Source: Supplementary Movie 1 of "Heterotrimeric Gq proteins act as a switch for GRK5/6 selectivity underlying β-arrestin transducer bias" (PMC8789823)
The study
The authors use human HEK293A cells lacking GRK2, 3, 5 and 6, proximity assays and single-molecule tracking to ask how ligands and G-protein activity affect which GRKs act on AT1R.

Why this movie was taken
It shows the two-colour single-molecule recordings for AT1R and GRK5, both re-expressed in the GRK2/3/5/6-deficient cells. HaloTag-AT1R is labelled with SF650 (magenta) and SNAP-tag-GRK5 with TMR (green). TIRF microscopy images fluorescence at or near the membrane facing the coverslip. Panels, left to right: AT1R, GRK5, merged. The film shows different treatments in turn, named at top left; the first is vehicle and the last is YM + Ang II (the Gq inhibitor YM-254890, then angiotensin II). The paper's other condition sets are Ang II alone and TRV027, a β-arrestin-biased ligand; their place in the film is not confirmed here. Recordings were made 15-30 min after ligand or vehicle, about 33 ms per frame, played in real time. Scale bar 5 µm.

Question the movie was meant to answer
How do AT1R and GRK5 molecules move, and where do they coincide, under each treatment?

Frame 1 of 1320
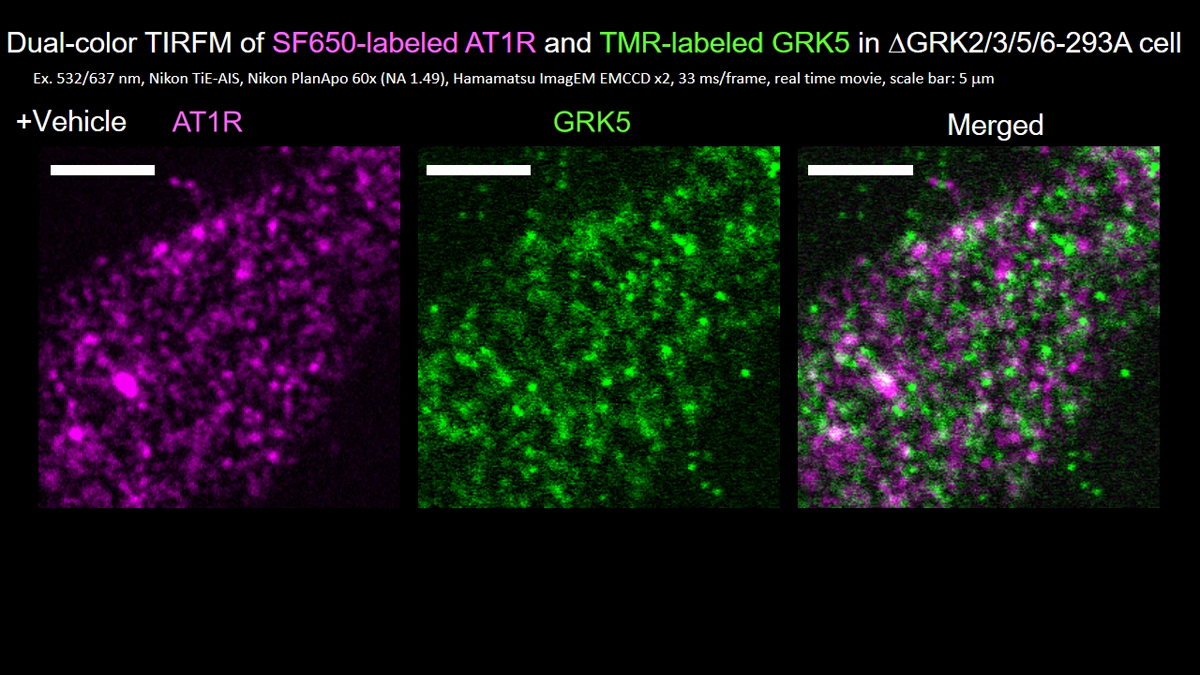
AT1R is the Gq-coupled receptor for angiotensin II. Once a ligand activates it, GRKs phosphorylate its cytoplasmic tail, β-arrestin binds, and the receptor is desensitized and often internalized. In other work, GRK2 and GRK3 are drawn from the cytosol largely by Gβγ released from active G proteins, whereas GRK5 holds itself on the inner membrane leaflet through basic and amphipathic segments that bind phospholipids such as PIP2. GRK5 can therefore meet receptors by diffusing in the membrane. With the four endogenous GRKs removed, this cell tests how ligand and Gq activity change those encounters.

Under vehicle, AT1R is already spread over the cell's adherent membrane as many small puncta, with one much larger patch that is probably a receptor cluster or a vesicle close to the membrane. GRK5 also occupies this membrane without added agonist, as discrete spots over a diffuse haze, consistent with its lipid anchoring. Most puncta of the two proteins lie apart, but some overlap, including part of the large patch and several spots near the cell edge. At this density, chance overlap is expected, so one frame cannot establish binding; joint movement would be stronger evidence. The few GRK5-channel spots beyond the cell margin are probably dye or protein stuck to the glass.

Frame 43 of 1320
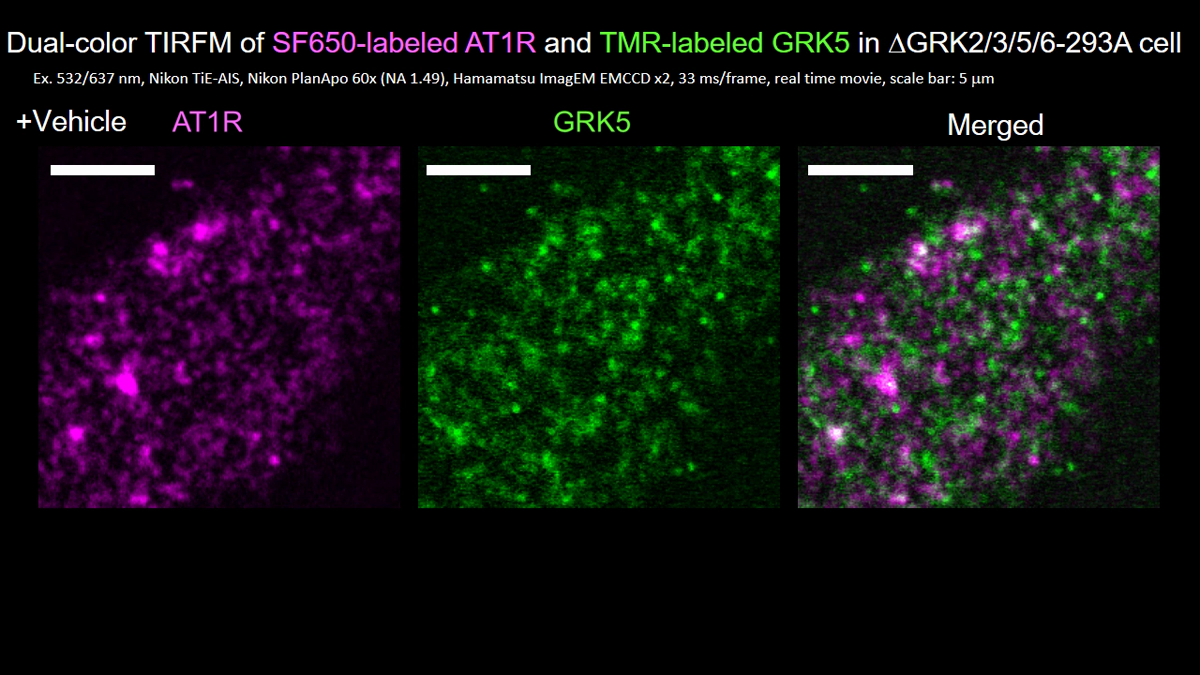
Over about half a second without agonist, AT1R and GRK5 behave as two mostly independent, mobile populations, with a few receptor assemblies held in place. The first 0.9 s or so is a held image, so only the later motion counts. Within it most small AT1R puncta rearrange, whereas the large patch and a smaller bright spot nearby stay put. These are probably clusters, clathrin-coated structures or docked vesicles, but no marker here distinguishes them.

GRK5 redistributes faster than these receptor assemblies do. Most of its spots cannot be matched between the sampled moments, as expected if it diffuses along the inner leaflet and exchanges with cytosol. Bleaching probably contributes, since an isolated bright spot beyond the cell margin also disappears.

GRK5 overlap with the large patch fluctuates without being lost, the smaller stationary AT1R spot carries GRK5 signal each time, and AT1R assemblies near the upper cell edge overlap it later. Basal encounters or trapping in a shared membrane domain could explain this; sustained joint movement is not shown.

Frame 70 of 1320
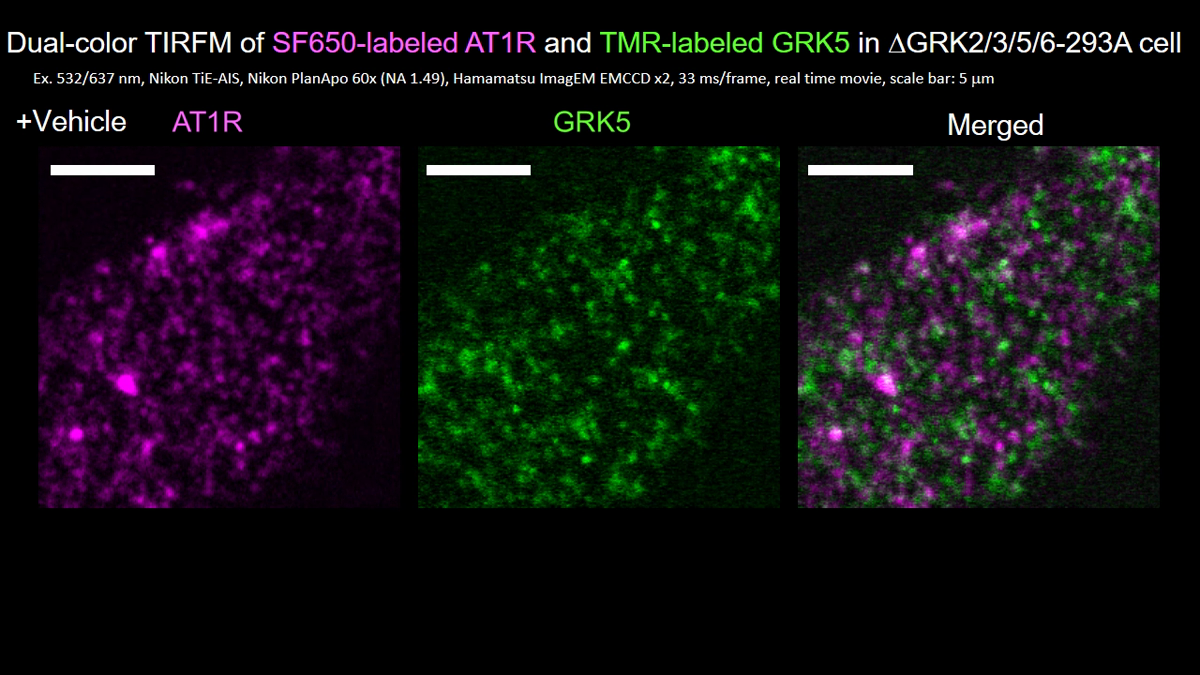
GRK5 under vehicle now separates into a fast majority and a small, fixed minority. Across this roughly 0.9 s, most GRK5 spots and hazy patches shift or vanish within a few frames, as expected for lipid-anchored kinase that diffuses and exchanges with cytosol. A few compact spots, however, stay in place throughout, which refines my earlier picture of rapid turnover. One, inside the upper cell edge, coincides with AT1R at the start but stands alone at the end, so holding GRK5 there does not appear to require detectable receptor. These spots could be trapped kinase or dye stuck to the glass beneath the cell.

The two stationary AT1R assemblies persist, and both keep GRK5 for most of the interval. At the smaller one it stays far above the level at most other places in the cell and falls only at the end; at the large patch it dips early and then recovers. GRK5 also thins out at the edge clusters. Overlap that lasts this long at both assemblies is more than one chance passage. Repeated basal visits or a shared domain could explain it, without any agonist.

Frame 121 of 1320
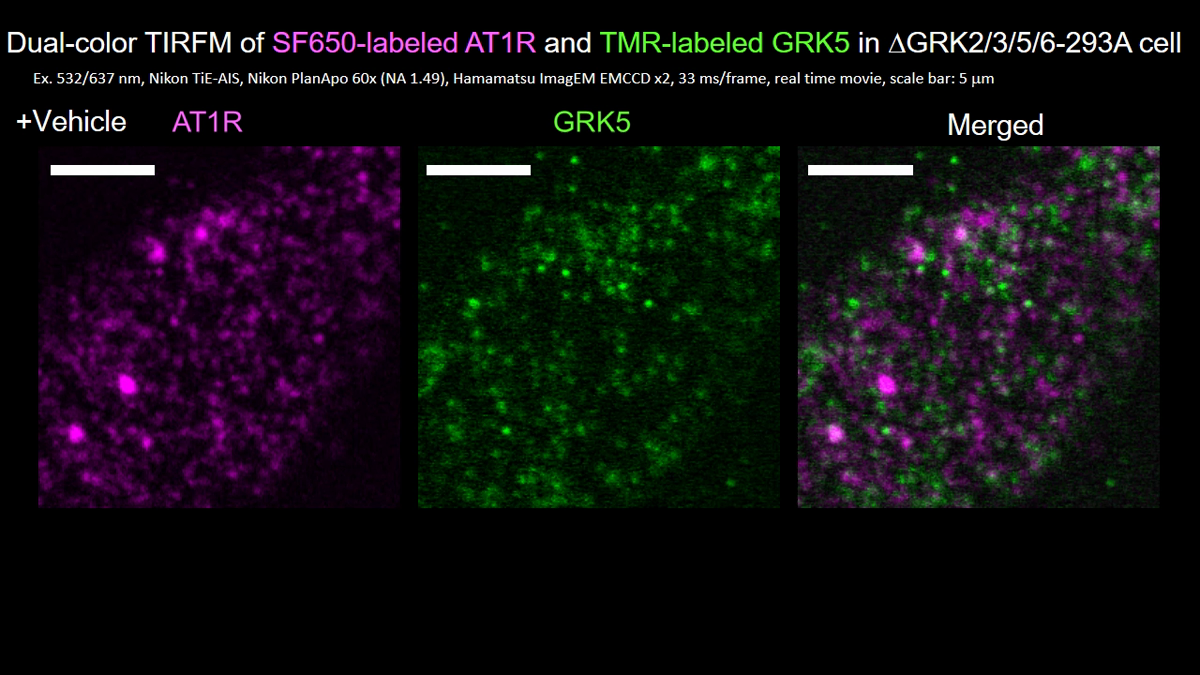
GRK5 at fixed sites lets go, or goes dark, at very different times, so the stationary minority turns over slowly. The fixed spot inside the upper cell edge stays in place for another second and then is absent from one sampled moment to the next. Two other compact spots, deeper inside the cell and with little AT1R, hold position for the whole 1.7 s, as they have since the first seconds. Abrupt loss fits release or bleaching of one or a few dyes. A spot outside the cell margin also appears, stays put for about 0.5 s and vanishes, so such arrests can occur without cell membrane and some spots inside may likewise be glass-bound.

Mobile GRK5 thins across the lower and central membrane, probably largely through bleaching, since vehicle offers no obvious signal for release. The large AT1R patch keeps its receptors but loses most GRK5 within about a tenth of a second, a drop too sharp for gradual bleaching of many dyes. The smaller stationary assembly keeps a weaker GRK5 signal. Receptor assemblies thus outlast some GRK5 visits, and I still see no convincing co-movement.

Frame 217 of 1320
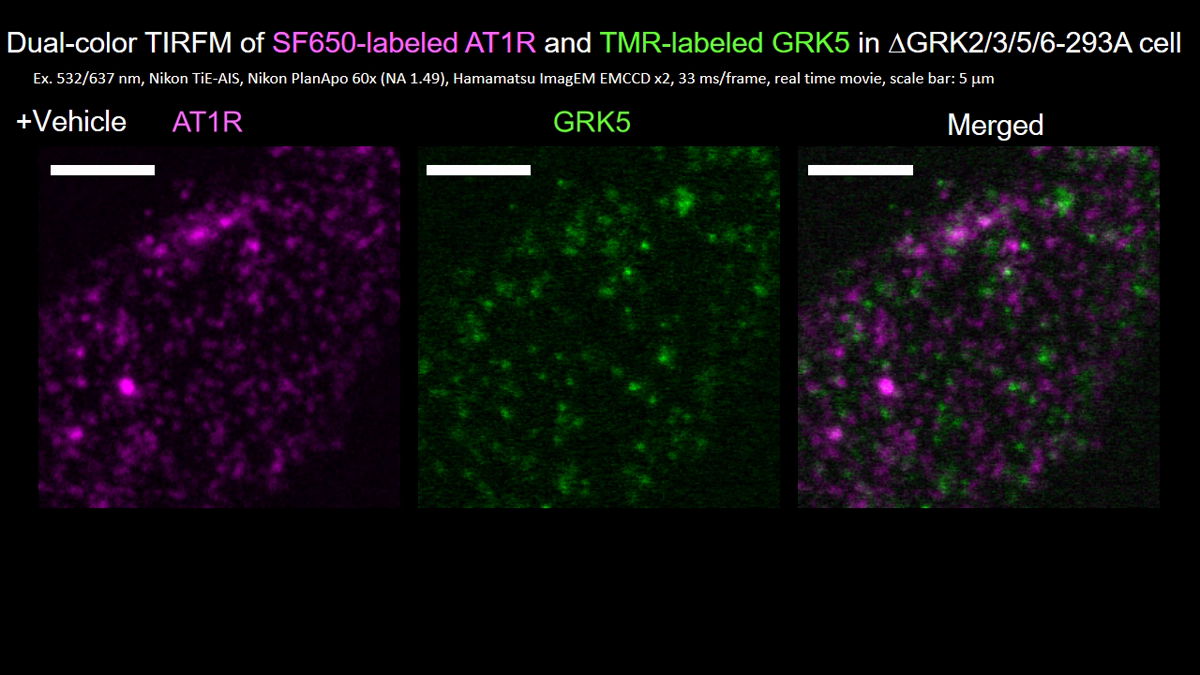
GRK5 can stay at one site for far longer than a second. Over these 3.2 s, two compact spots inside the upper cell edge, both held since the first seconds, keep their positions for about 2.5 and 2.9 s more and then are gone within a frame or two, so each stayed for more than 5 s in all. Their steady brightness and single-step loss fit one or a few dyes bleaching or releasing. A neighbour appears partway through and remains. A very bright spot in the lower membrane is lost after a shorter stay of about 1.5 s. The two long-held spots carry little AT1R, whereas the later neighbour lies over some AT1R signal already there, so chance receptor passage past a trapped or glass-bound molecule remains possible.

Receptor assemblies are also impermanent. The outermost AT1R cluster at the upper edge weakens by about a third and breaks up, while adjacent receptors form a loose band along the edge that carries some GRK5 signal. Dispersal, departure from the TIRF layer or bleaching could explain the loss. The large patch persists with little GRK5, while the smaller assembly still shows overlap.

Mobile GRK5 keeps thinning, probably mainly through bleaching. I see no clear joint movement under vehicle.

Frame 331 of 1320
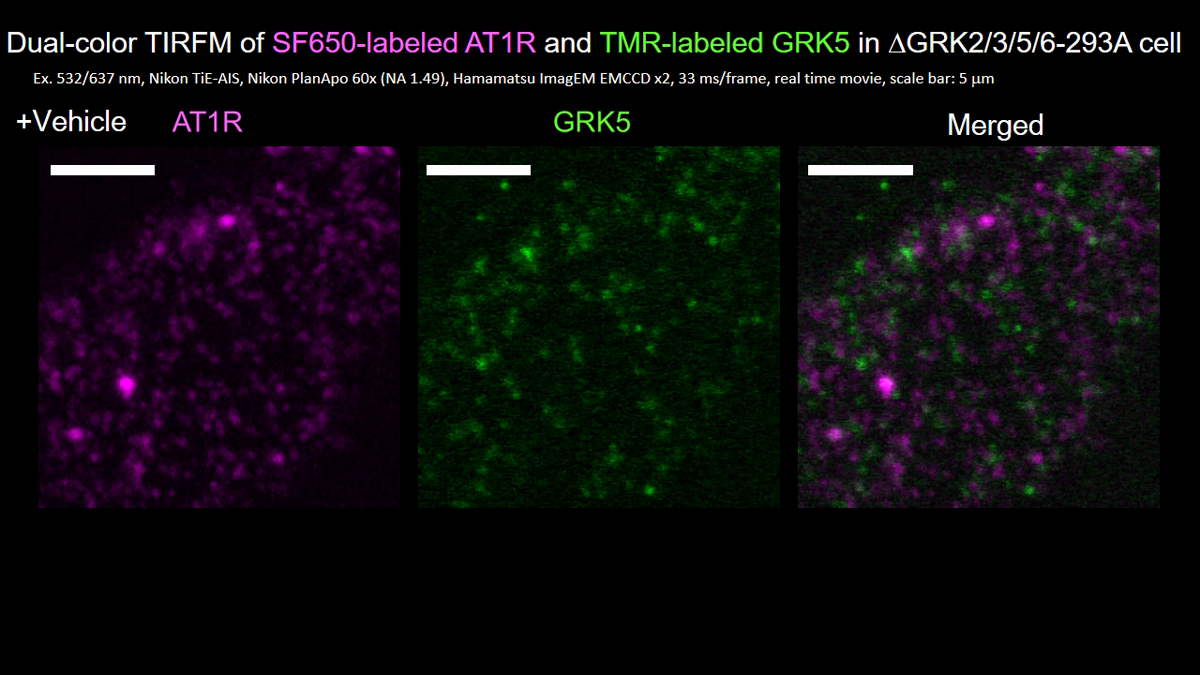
GRK5 returns to a few receptor-rich places at the upper cell edge, while the brightest AT1R assembly goes largely without it. The edge band of receptors I described loosens: one compact AT1R assembly stays put with little GRK5, and its neighbour spreads into a dimmer haze that still overlaps GRK5 at several moments. Farther along the edge, GRK5 gathers beside or over another AT1R cluster and keeps changing shape for about 2 s, while the receptors there dim. Repeated visits to a shared domain could explain this, but an edge ruffle or fold would enrich both proteins without binding.

The later-arriving GRK5 spot inside the edge dims and is lost within about 0.6 s, but signal flickers back at the same place about 0.5 s later. That return argues against simple bleaching there; dye blinking or fresh kinase reaching the same site fits better. The large AT1R patch persists, and the smaller assembly still carries faint GRK5 about 9 s after the recording began. Receptor signal elsewhere dims, probably mostly through bleaching.

The last 0.8 s or so is a held final image, so its apparent standstill is not molecular arrest. Vehicle has shown recurrent overlap, lasting at one assembly, but no convincing joint movement.

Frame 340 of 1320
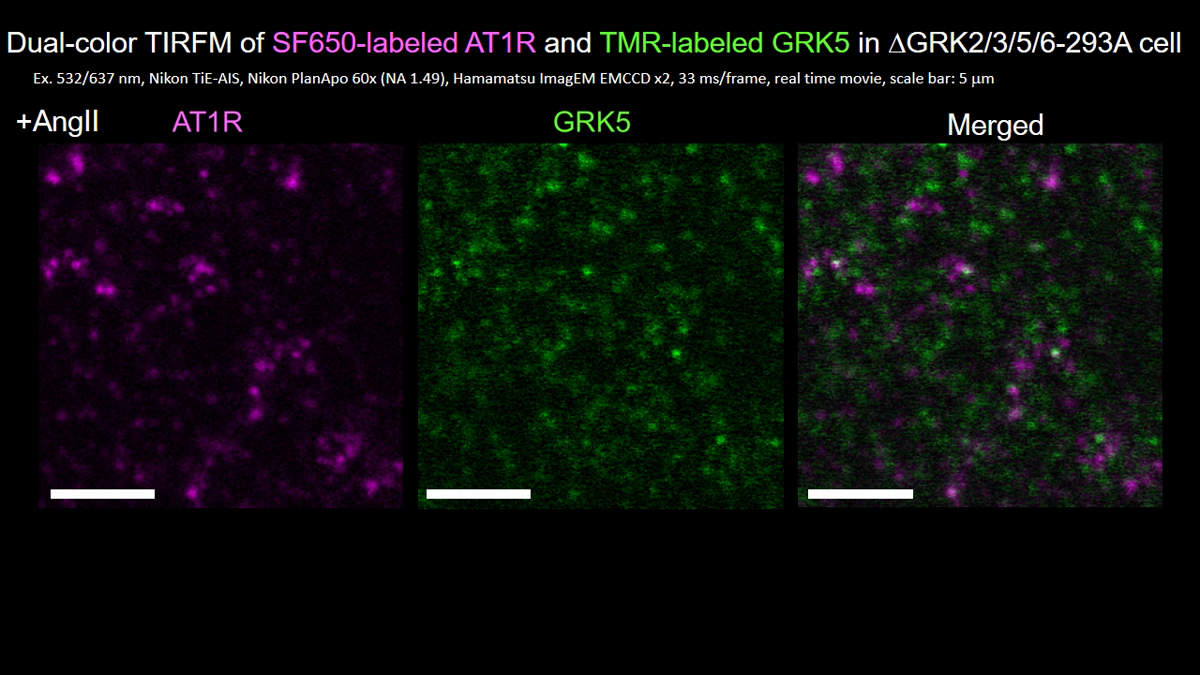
The film now moves to a different cell, 15-30 min after Ang II, so this is a later stage of the response rather than receptors reorganizing before us. Agonist-exposed AT1R sits largely in groups of bright, closely packed puncta, with sparse, dim receptors between them, whereas the vehicle cell had many scattered puncta and a few large assemblies. In other work, GRK-phosphorylated AT1R recruits β-arrestin, gathers in clathrin-coated pits and enters endosomes. These groups are probably such pits or endosomes close to the membrane, but cell-to-cell variation could contribute.

GRK5 remains widespread at the adherent membrane as spots over haze, so Ang II has not cleared it from there. Its apparent abundance compared with late vehicle may partly reflect less bleaching. Most GRK5 lies away from AT1R, but compact spots coincide with several receptor groups. That is compatible with GRK5 engaging active receptors, though a single moment cannot exclude chance overlap.

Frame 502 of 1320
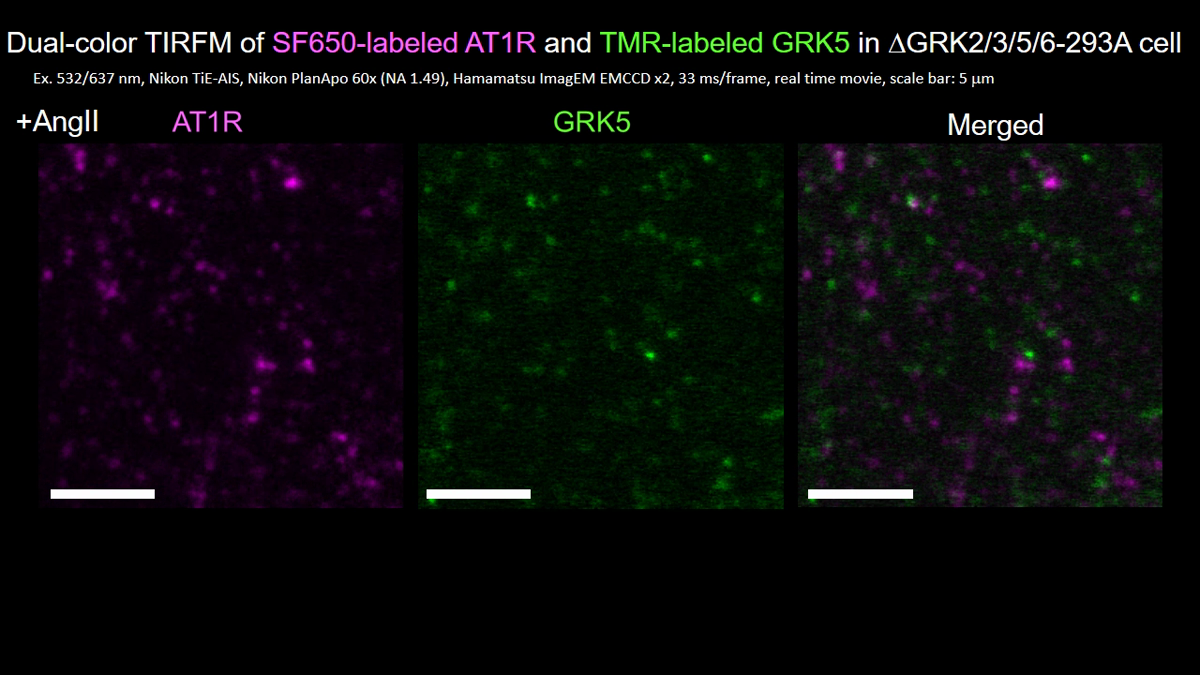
GRK5 now dwells on several AT1R assemblies in this Ang II cell, for seconds at a time. The view is held for the first 0.7 s or so; over the 4.6 s of motion that follow, one compact GRK5 spot stays with an upper receptor group for about 1 s, shifting within it, and is then lost while the receptors remain. GRK5 next brightens in steps on a small receptor pair that was already there, from about 0.7 s into the motion, and holds to the end, almost 4 s. GRK5 also returns to the ring-like receptor group near the lower edge of the field and stays about 3 s before it stops abruptly. Both partners are nearly stationary, so this is shared confinement, not joint travel. Docking on clustered, active receptors fits, though a common domain without direct binding remains possible. The vehicle cell also kept GRK5 at one AT1R assembly, so duration alone does not prove an agonist effect; here there are more such sites.

Two receptor groups fade and loosen, while another bright assembly persists nearby. This selective loss suggests dispersal or movement inward, perhaps endocytic, in addition to bleaching. Mobile GRK5 thins again, so its initial abundance probably did reflect less bleaching.

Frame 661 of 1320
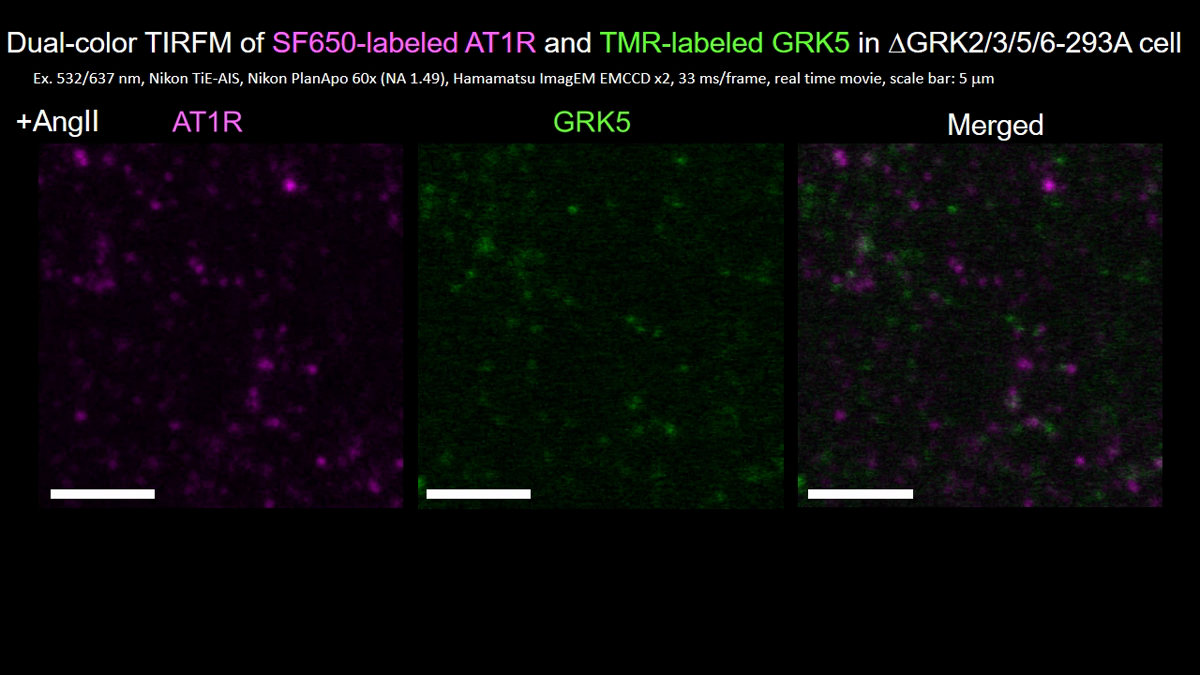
GRK5's stay on clustered AT1R under Ang II is finite but long. The spot on the small receptor pair keeps its raised brightness for about 1.5 s and then goes out between two sampled moments, ending a visit of roughly 5.4 s, while the receptors there dim but remain. Kinase release would explain this, as would bleaching of the last dyes; loss of the whole assembly from the TIRF layer is less likely, since AT1R is still seen. Another GRK5 spot appears beside the central receptor group as the interval opens, holds at steady brightness for about 3.4 s and vanishes in one step, as a single molecule would. It sits about half a micrometre from the receptors, so this long arrest need not reflect AT1R binding.

New overlap forms elsewhere. Diffuse GRK5 lingers at the left receptor group for the last 2 s or so of motion, where AT1R is hazy too; membrane moving closer to the glass could raise both without binding. GRK5 also appears late on receptors just below the central group. The brightest AT1R assembly persists with at most faint, early GRK5, so clustering alone does not ensure detectable kinase. Mobile GRK5 keeps thinning, probably mostly by bleaching. The last 0.6 s is a held image.

